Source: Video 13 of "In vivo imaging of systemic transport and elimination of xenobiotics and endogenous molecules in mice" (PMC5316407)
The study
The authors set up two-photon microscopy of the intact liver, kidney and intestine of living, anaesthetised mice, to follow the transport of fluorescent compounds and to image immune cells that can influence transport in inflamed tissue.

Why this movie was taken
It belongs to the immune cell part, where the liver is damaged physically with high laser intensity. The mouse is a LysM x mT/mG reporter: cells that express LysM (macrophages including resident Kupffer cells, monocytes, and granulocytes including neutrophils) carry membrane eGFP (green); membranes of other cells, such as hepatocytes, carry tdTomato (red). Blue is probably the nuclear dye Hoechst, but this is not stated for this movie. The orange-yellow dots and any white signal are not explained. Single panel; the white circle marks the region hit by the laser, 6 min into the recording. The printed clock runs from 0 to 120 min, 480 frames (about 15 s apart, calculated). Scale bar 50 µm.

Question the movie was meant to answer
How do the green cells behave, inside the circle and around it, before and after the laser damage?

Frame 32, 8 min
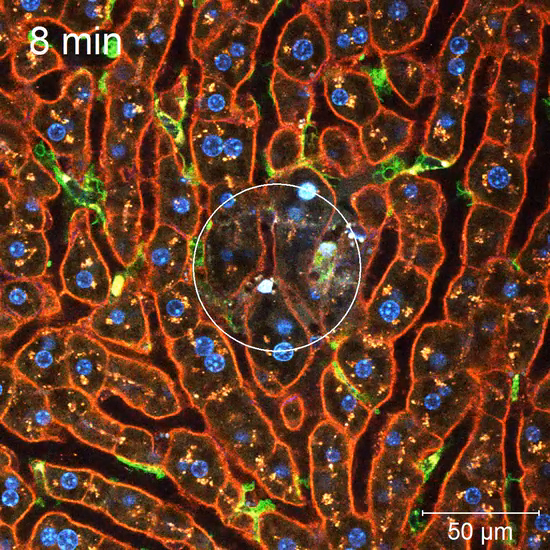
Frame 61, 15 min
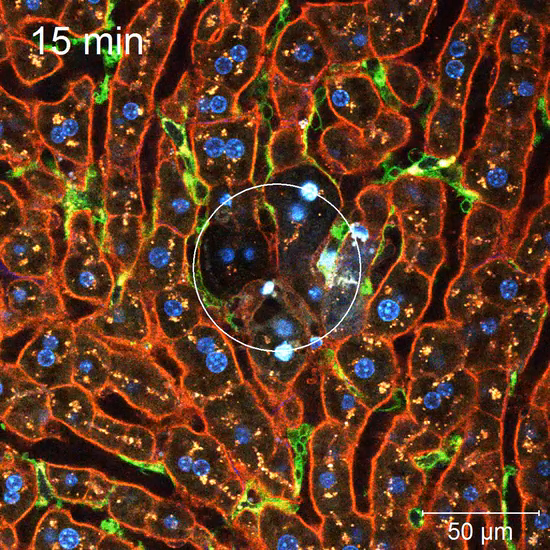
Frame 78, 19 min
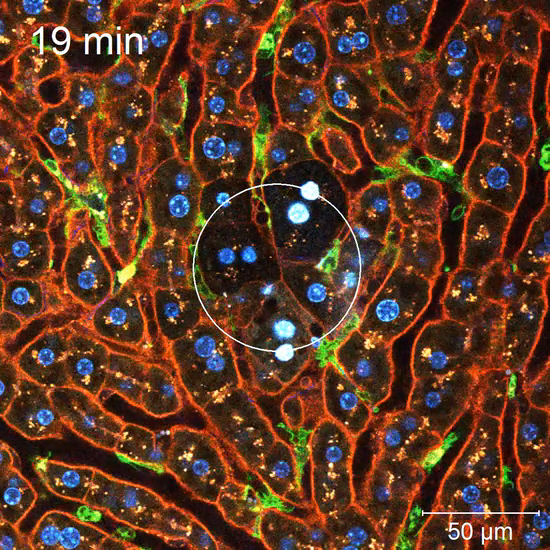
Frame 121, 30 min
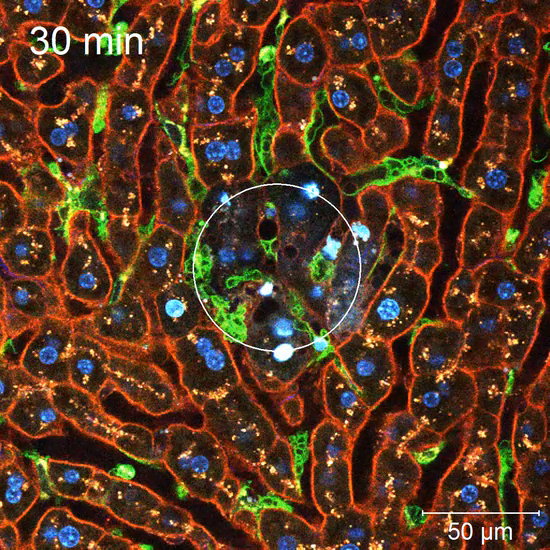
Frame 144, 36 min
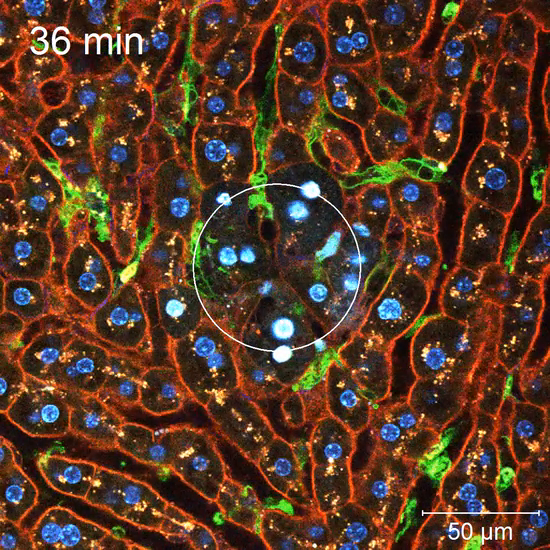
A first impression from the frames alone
Two-step delayed death of a bystander hepatocyte: cytoplasm darkens for about 20 min, then the nucleus brightens and the cytoplasm turns hazy. Frames: the cytoplasm dims after the hit and is very dark at 24 min, while the nucleus still looks normal and the tdTomato border is continuous. By 27-30 min the nucleus is intensely stained and the cytoplasm has become greyer instead of darker. The abrupt second step suggests loss of a permeability barrier after a period of metabolic failure or slow leakage (inference). No eGFP cell is clearly in contact at that time, so leukocyte killing is unlikely. Sublethal laser exposure, a shared compartment with the dead neighbour, or local ischaemia could each be the cause.

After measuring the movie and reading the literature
One liver cell beside a burn dies late
One liver cell lying about 1 µm outside a laser burn lost most of its cytoplasmic glow over roughly 18 minutes while its outline stayed in place, and at 27 minutes its nucleus lit up within about a minute, as expected if its membrane had become leaky, though no test of leakiness was made.

What is missing first: no impermeant dye, no metabolic channel and no second laser lesion exist in these files, so cause and mechanism are untested. The claim rests on one cell.

That cell, on the lower left flank of the burn, does what the first reader described. Its cytoplasm falls by 24 min to 0.38 and 0.30 of baseline in red and 0.47 and 0.39 in green; none of 37 control patches falls so low in red or green. Blue falls less clearly. The outline and granules stay in place. At 27 min the nucleus goes to near saturation in about a minute, the rim before the centre, while the cytoplasm turns hazy. Later the red border is lost and green cells wrap and enter the cell.

Several measurements go against a simple reading. Red had dropped about 10% before the hit, against about 3% in controls. The nucleus dimmed and shifted at 21-25 min, so movement or focus plays some part. Five other hepatocytes outside the circle, two with nuclei at nearly the same distance or slightly farther, did not show the sequence, though one brightened slowly. Inside the circle, one binucleate cell went dark and hazy without lasting nuclear saturation, and another was dark with an already bright nucleus, so the order is not general; the haze rises there in about the same window.

The best reading is delayed necrosis at the lesion edge, with membrane failure at step 2. 'Metabolic failure' is not shown, since the fading signal is unidentified. 'Bystander' is doubtful, with the cell about 0.8 µm from the marked rim. 'Not leukocyte killing' holds for most of the fading, but green pixels lay within about 1 µm of the border in frames 103-107, just before the nucleus lit, so a part in the last step is open.

The undamaged LysM liver shows no such darkening at 31 sites, but only for 16 min. In the Tie2 liver two sites whiten gradually with no stated hit, and one also fades and recovers, so the laser may not be required.

The passages read, Fig. 10 and the legends do not report it. The nearest opened paper shows delayed nuclear dye uptake in mouse liver after electroporation; another shows single hepatocytes losing mitochondrial signal. What remains new is one linked time course in one cell.

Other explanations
1) Pre-existing decline, imaging phototoxicity or focus (20% as main cause of step 1): for, the fall before the hit, the nuclear dip and shift, and the Tie2 site; against, 37 control discs do not fall as far in red or green and the outline and granules stay sharp. 2) Coupling or leakage from the dead neighbour (15%): fits gradual decline in one adjacent cell; untestable, and other nearby hepatocytes do not darken. 3) Local ischaemia (8%): blood flow was not measured; other nearby hepatocytes keep their signal. 4) Leukocyte as cause of step 1 (5%): an eGFP cell already lay beside the cell before the hit, but the main fall follows the hit. 5) Leukocyte contact as trigger of step 2 (10-15%, a separate question): green pixels come within 2 px (0.9 µm) of the mask in frames 103-107 and 109, just before and during brightening; against, green was 4.5-5 px away at frames 46, 58 and 82 without effect. The first reader's 'no contact' is too strong. 6) Step 2 as failed dye export or general haze rather than permeabilisation (25%): not excluded.

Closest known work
Nearest: PMC8298444 (opened): LysM-eGFP mouse liver in vivo after electroporation; SYTOX-positive nuclei increase at 1-2 h, and it cites focal burns giving propidium-positive necrosis within minutes. Same: delayed nuclear dye uptake in injured liver with neutrophils. Different: electroporation, area counts, no single-cell fading. PMC3950152 (opened): single hepatocytes in vivo lose mitochondrial signal all-or-none, NAD(P)H falls in depolarised cells; ethanol, reversible, death rare. PMC4208781 (opened): multiphoton photodamage raises endogenous fluorescence, opposite to step 1. PMC5341010 (opened): commentary on the source paper; the passages found do not treat this. PMC4694640 and PMC4496231 were not opened (abstracts only). Left as new: only the linked time course in one hepatocyte at a laser lesion, n = 1.

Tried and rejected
First tracker jumped to a neighbouring nucleus; replaced. First controls used a wrong circle centre and included the focal cell; redone. In-circle coordinates were off; redone. Nuclear shrinkage by threshold follows brightness and is not claimed. Cell swelling was not measured. Corrected on rechecking: blue also falls to some degree, the decline began before the hit, one Tie2 site is a partial match, and 'closed membrane' before step 2 is not shown.

